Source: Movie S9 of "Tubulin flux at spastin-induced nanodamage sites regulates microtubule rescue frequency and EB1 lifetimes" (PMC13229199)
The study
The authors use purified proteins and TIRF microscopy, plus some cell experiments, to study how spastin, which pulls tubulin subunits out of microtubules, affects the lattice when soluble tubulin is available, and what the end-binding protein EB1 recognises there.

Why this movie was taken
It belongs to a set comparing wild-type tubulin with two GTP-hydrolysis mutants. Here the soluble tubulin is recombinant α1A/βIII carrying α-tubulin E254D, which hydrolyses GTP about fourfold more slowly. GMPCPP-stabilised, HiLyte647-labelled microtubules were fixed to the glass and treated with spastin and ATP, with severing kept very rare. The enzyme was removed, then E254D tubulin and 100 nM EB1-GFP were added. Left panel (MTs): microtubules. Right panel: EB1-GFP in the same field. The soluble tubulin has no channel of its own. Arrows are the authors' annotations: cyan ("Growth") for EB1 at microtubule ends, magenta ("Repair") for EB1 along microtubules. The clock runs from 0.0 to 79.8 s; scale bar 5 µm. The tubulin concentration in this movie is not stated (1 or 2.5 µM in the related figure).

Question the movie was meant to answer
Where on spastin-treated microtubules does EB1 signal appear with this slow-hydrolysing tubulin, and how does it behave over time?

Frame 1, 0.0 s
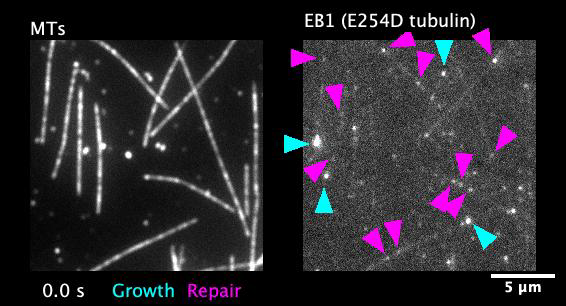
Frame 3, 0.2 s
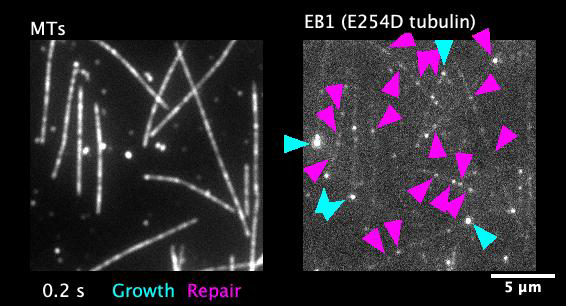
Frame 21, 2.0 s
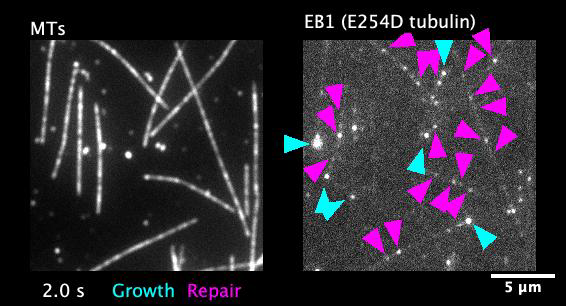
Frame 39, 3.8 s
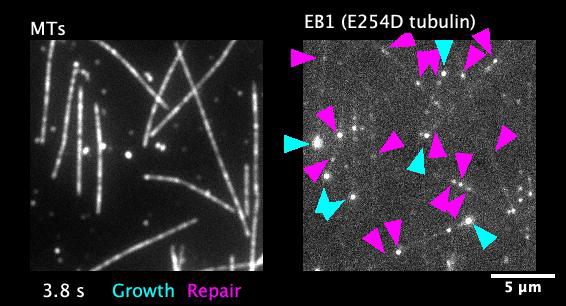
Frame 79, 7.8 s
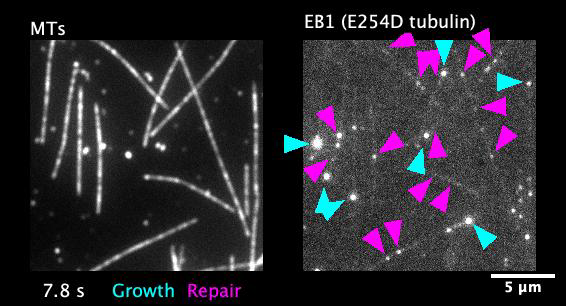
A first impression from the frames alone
Shaft sites lose EB1 over tens of seconds while most ends keep or gain it. Seen: shaft spots and 'Repair' arrows are numerous in the first 20 s and sparse at the end. Over the same time most end spots become brighter and more continuous, and 'Growth' marks increase. Known: E254D hydrolyses slowly but not infinitely slowly, and EB1 favours the pre-hydrolysis state. Inference: a gap closes and stops receiving new dimers, so its EB1 sites age together, whereas an end is renewed. EB1 loss would then be a clock for the age of a repair patch. Brightening ends argue against bleaching as the only cause, but dissociation of the inserted tubulin would also remove EB1.

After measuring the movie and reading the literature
EB1 leaves repair patches but stays at ends
In one movie of spastin-damaged microtubules repaired with slow-hydrolysing tubulin, the number of EB1-marked shaft sites fell from about 38 to 20 in 80 s while 9 of 10 lit ends kept or gained EB1, which fits the GTPase timer that the source paper already reports.

The test that would settle the cause, labelled E254D tubulin, cannot be run on this movie, and there is no second E254D field. What is seen is the following.

I detected EB1 sites throughout Movie S9 so that early-bright ones were not favoured, and followed 96 shaft sites away from ends and halos. The number lit fell from about 38 in the first ten seconds to about 20 in the last, and about as strongly at two stricter thresholds. Not every site dims: 37 fell, 49 stayed flat and 10 rose. Of ten ends that carry EB1, six brighten at least 1.8-fold, three hold and one fades. The faint EB1 on undecorated lattice does not fall, so bleaching is not a good explanation.

The sister movies point to hydrolysis. With non-hydrolysing E254A tubulin, lit shaft sites rise from about 5 to 25. The chance that a lit site is off four seconds later is 0.23 for E254D and 0.08 for E254A, with separate confidence intervals at all three thresholds. Wild type is higher, 0.52, but has so few bright sites that the difference is lost at the strictest threshold. Each tubulin is represented by one movie, with its own display scale and unknown start after perfusion.

The reader's further picture, of gaps that close and then age together, did not pass. If sites aged together, loss should become more likely with age. It becomes less likely: 38 of 90 in the first four seconds after lighting, 6 of 46 beyond 24 s. New sites also keep lighting, at a falling rate. The simplest reading is a mixture of brief and long-lived sites, so EB1 is at best a rough clock for a single patch. It also means that no single rate can be compared with the published one.

Some dark sites light again, 20 of 61 on a loose test. Requiring true darkness leaves 7 of 25, and E254A shows a similar loose fraction, 3 of 11, so flicker near threshold is the likelier cause. Loss of tubulin after hydrolysis remains possible.

The source paper already makes the main point. It names the GTPase as the timer, gives median lifetimes of about 1 s and 12.6 s, contrasts E254A islands that plateau with ends that keep rising, and shows an E254D site fading in Fig. 4. Its Methods state that lifetimes are not single-exponential, which matches the falling loss rate. Slower EB3 loss at E254D ends was known earlier. Only the field count over time is added. I score the finding as real, right in its core and already reported.

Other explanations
1. Bleaching or focus drift: about 3%. Against: flat diffuse lattice and background, brightening ends, rising E254A sites under the same stated acquisition.
2. Inserted tubulin dissociates and takes EB1 with it: about 10% as main cause; untested because the tubulin is unlabelled. For: EB1 loss alone cannot tell the two apart. Against: most E254A sites persist. E254A cannot exclude loss only after conversion to GDP-tubulin.
3. Damage is used up, so fewer new events: contributes (ON events 30 to 15 per 20 s) but cannot explain loss from lit sites.
4. Detection or arrow artefact: about 2%. The trend holds at three thresholds with halo regions excluded.
5. EB1 recognises open edges and leaves on closure: about 5%. Against: S10 starts almost unlit and accumulates persistent signal.

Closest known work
Nearest: PMC13229199 (source, opened at passages): same experiment and same conclusion, hydrolysis times EB1 at repair sites. Left as new: only a count over time in one field.
PMC7018511 (Roostalu et al. 2020, opened at passages): E254D lengthens the EB3 binding lifetime fourfold at growing ends; about 0.2 per s for wild type. Differs: ends and EB3, not shaft repair.
Not opened, search openings only: PMC7280784 (CLASP, tubulin incorporation at lattice damage), PMC6742484 and PMC10883673 (EB1 favours open or edge structures, rival 5).

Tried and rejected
A first null was not on the EB1 ridge and its low threshold counted diffuse lattice as occupied; replaced by a ridge null. Central contrast at ends misled when ends broadened or moved; aperture sums used. The raw first-20 s onset count included 41 sites already lit; a check counts real onsets only. Agreement of the pooled E254D loss rate with the published GTPase rate was dropped because the rate falls with site age. Relighting as evidence for renewed repair was downgraded after the strict dark test. S9 starts with sites and ends lit and S10 almost dark, so time since perfusion is not matched.

